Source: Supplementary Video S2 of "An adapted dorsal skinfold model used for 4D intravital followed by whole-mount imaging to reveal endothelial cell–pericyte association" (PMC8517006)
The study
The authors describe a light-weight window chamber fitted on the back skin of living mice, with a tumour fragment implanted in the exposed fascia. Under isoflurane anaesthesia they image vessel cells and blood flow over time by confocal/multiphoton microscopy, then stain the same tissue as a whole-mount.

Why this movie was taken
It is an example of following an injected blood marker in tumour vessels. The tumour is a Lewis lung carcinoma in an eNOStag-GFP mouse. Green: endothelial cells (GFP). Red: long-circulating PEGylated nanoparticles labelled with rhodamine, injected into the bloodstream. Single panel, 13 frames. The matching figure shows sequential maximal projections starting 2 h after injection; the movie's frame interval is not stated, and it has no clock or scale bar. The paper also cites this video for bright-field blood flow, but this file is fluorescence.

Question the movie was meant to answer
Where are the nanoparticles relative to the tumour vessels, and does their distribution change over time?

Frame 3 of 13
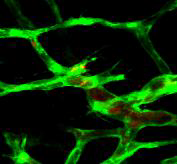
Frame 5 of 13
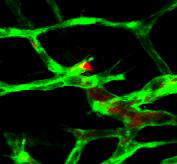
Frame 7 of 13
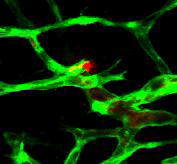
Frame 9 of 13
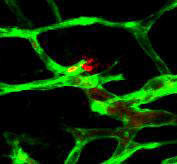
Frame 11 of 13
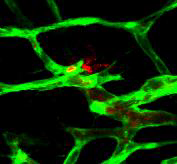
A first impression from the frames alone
Escaped nanoparticles appear much more concentrated than those in the nearby vessel. Seen: the deposit at the sprout tip saturates and the sprout's internal focus is also strong, while the nanoparticles in the wide vessel stay dim. Established: plasma leaking through a gap cannot by itself become more concentrated than plasma, and a maximal projection keeps the peak value, so greater vessel thickness should not reverse the comparison. Inference: something concentrates the particles. Options are a wall or matrix that passes water but retains particles, packing in a blind lumen, aggregation with protein or platelets, or uptake by a phagocyte or endothelial cell. This makes simple leakage incomplete as the explanation. Depth-dependent attenuation, red-cell exclusion, weaker signal under strong GFP and display scaling could exaggerate the contrast.

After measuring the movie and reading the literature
Leaked nanoparticles outshine the adjacent vessel, not all vessels
In the one leak in this movie, nanoparticles that escape at a tumour vessel sprout look much brighter than those in the wide vessel next to it, but a pocket at the sprout base was already bright before the leak and about five other vessel stretches in the same picture look bright too, so the movie does not show that escape itself concentrates them.

The tests that would settle the mechanism cannot be run: there are no raw z-slices, second tracer, flow data or cell markers, and there is only one leak in one movie. What follows separates what is seen from what is inferred.

Seen: particles at the sprout tip look far brighter than those in the adjacent wide vessel in all 11 frames from 3 to 13. By 3x3 peak the deposit is 5.9-8.9 times the lumen median and the internal focus 4.2-8.1 times. Averaging over 9x9 pixels reduces this to 2-3 times from frame 5, with no excess in frame 3. The deposit clips, so these are display floors, not concentrations. Green crosstalk is too small, and Fig. 9D shows the same structures.

The first reader inferred that something must concentrate the escaping particles. That takes the wide vessel as the measure of plasma. In the uncropped Fig. 9D about five other vessel stretches are much redder at the same time (by eye), and in Fig. 8A one blind sprout saturates while its marker is still inside. Vessel brightness therefore varies widely without escape.

The movie also holds a brighter upstream candidate. A pocket at the sprout base was about five times the lumen median before the leak. Its red fell to 0.59 as the sprout and deposit filled; none of 153 overlapping control boxes fell so far. The focus rose, fell and refilled. I infer discharge of marker-rich plasma followed by retention, at about 50%.

Several measurements weigh against this. The pocket lost only about a fifth of what the sprout and deposit gained, so supply continued. It stayed dimmer than the clipped deposit, and partly recovered. A bright spot at the right edge also dimmed without any leak. The tip filopodium vanished at frames 5-6, but one of four control structures also lost green without leaking, so this does not prove rupture. Extra concentration at the exit stays open (about 30%), and uptake by a cell could explain the ringed focus and late second spot.

The source paper reports a vascular burst with extravasation but, in the passages read, not this contrast. Liposome microleakages that brighten with time are described in another tumour (PMC10674452). What is left as new is the pocket that dims as the leak fills, seen once. Video S1 has no particle channel, so repetition is untested. Raw stacks with a co-injected dextran would decide.

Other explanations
1. Concentration during or after escape (sieving, packing in a blind tip, aggregation), about 30%. For: deposit and focus clip and persist, both outshine the pocket, and the pocket supplies only about a fifth of the gain; the external deposit becomes a compact crescent. Against: no raw scale; similarly bright vessels by eye. Not excluded, and could act together with the best explanation.
2. Uptake by a phagocyte, pericyte or endothelial cell as main cause, about 10%. For: rounded focus ringed by green; crescent; second spot beside another filopodium (mean 18 to 65, frames 9-13). Against: first signal appears within one or two frames; no cell marker.
3. Depth, red cells or display dimming only this lumen, about 10% as sole cause. For: 70 µm projection, unknown lookup table, clipped green, chroma loss, brighter vessels elsewhere. Against: contrast survives 9x9 averaging at 2-3x from frame 5.
4. GFP crosstalk: rejected.

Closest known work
Nearest opened: PMC10674452 (text only). Liposomes in 4T1 tumours form microleakages, local perivascular deposits whose fluorescence increases with time, and rare macroleakages; trapping under the endothelial basement membrane is proposed; liposomes are not taken up by neutrophils. Same: focal, brightening deposits beside tumour vessels. Differs: other tumour and dye; passages read give no deposit-to-lumen ratio, no sprout tip and no pre-filled pocket. Left as new: in one event, a bright pocket at the sprout base that dims as the sprout and deposit fill.
PMC9607095 (opened): same group's review; liposome extravasation minimal, heterogeneous and mostly perivascular. PMC8517006 (source, opened): names the burst. The paper's burst references 19 and 20 were not opened; the ten searches (18-20, 22-25, 30-32) returned no paper seen to measure this ratio, but they match titles and abstracts only.

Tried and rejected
Drift, duplicate frames and global gain change. GFP crosstalk. Lumen depletion: lumen flat. Chance dimming of the pocket: 0 of 153 control boxes fall as far, though boxes overlap and are not independent. Green masking of the pocket: green rises mainly after the fall. Filopodium collapse as evidence of rupture: withdrawn as specific evidence, because 1 of 4 control structures also lost green. Assumed gamma conversion (ratios of about 50-120): discarded, gamma unknown. Compression as sole cause: rejected because Fig. 9D repeats the pattern. Fig. 9D is view-only, so vessel comparisons there are by eye, uncounted by pixels.

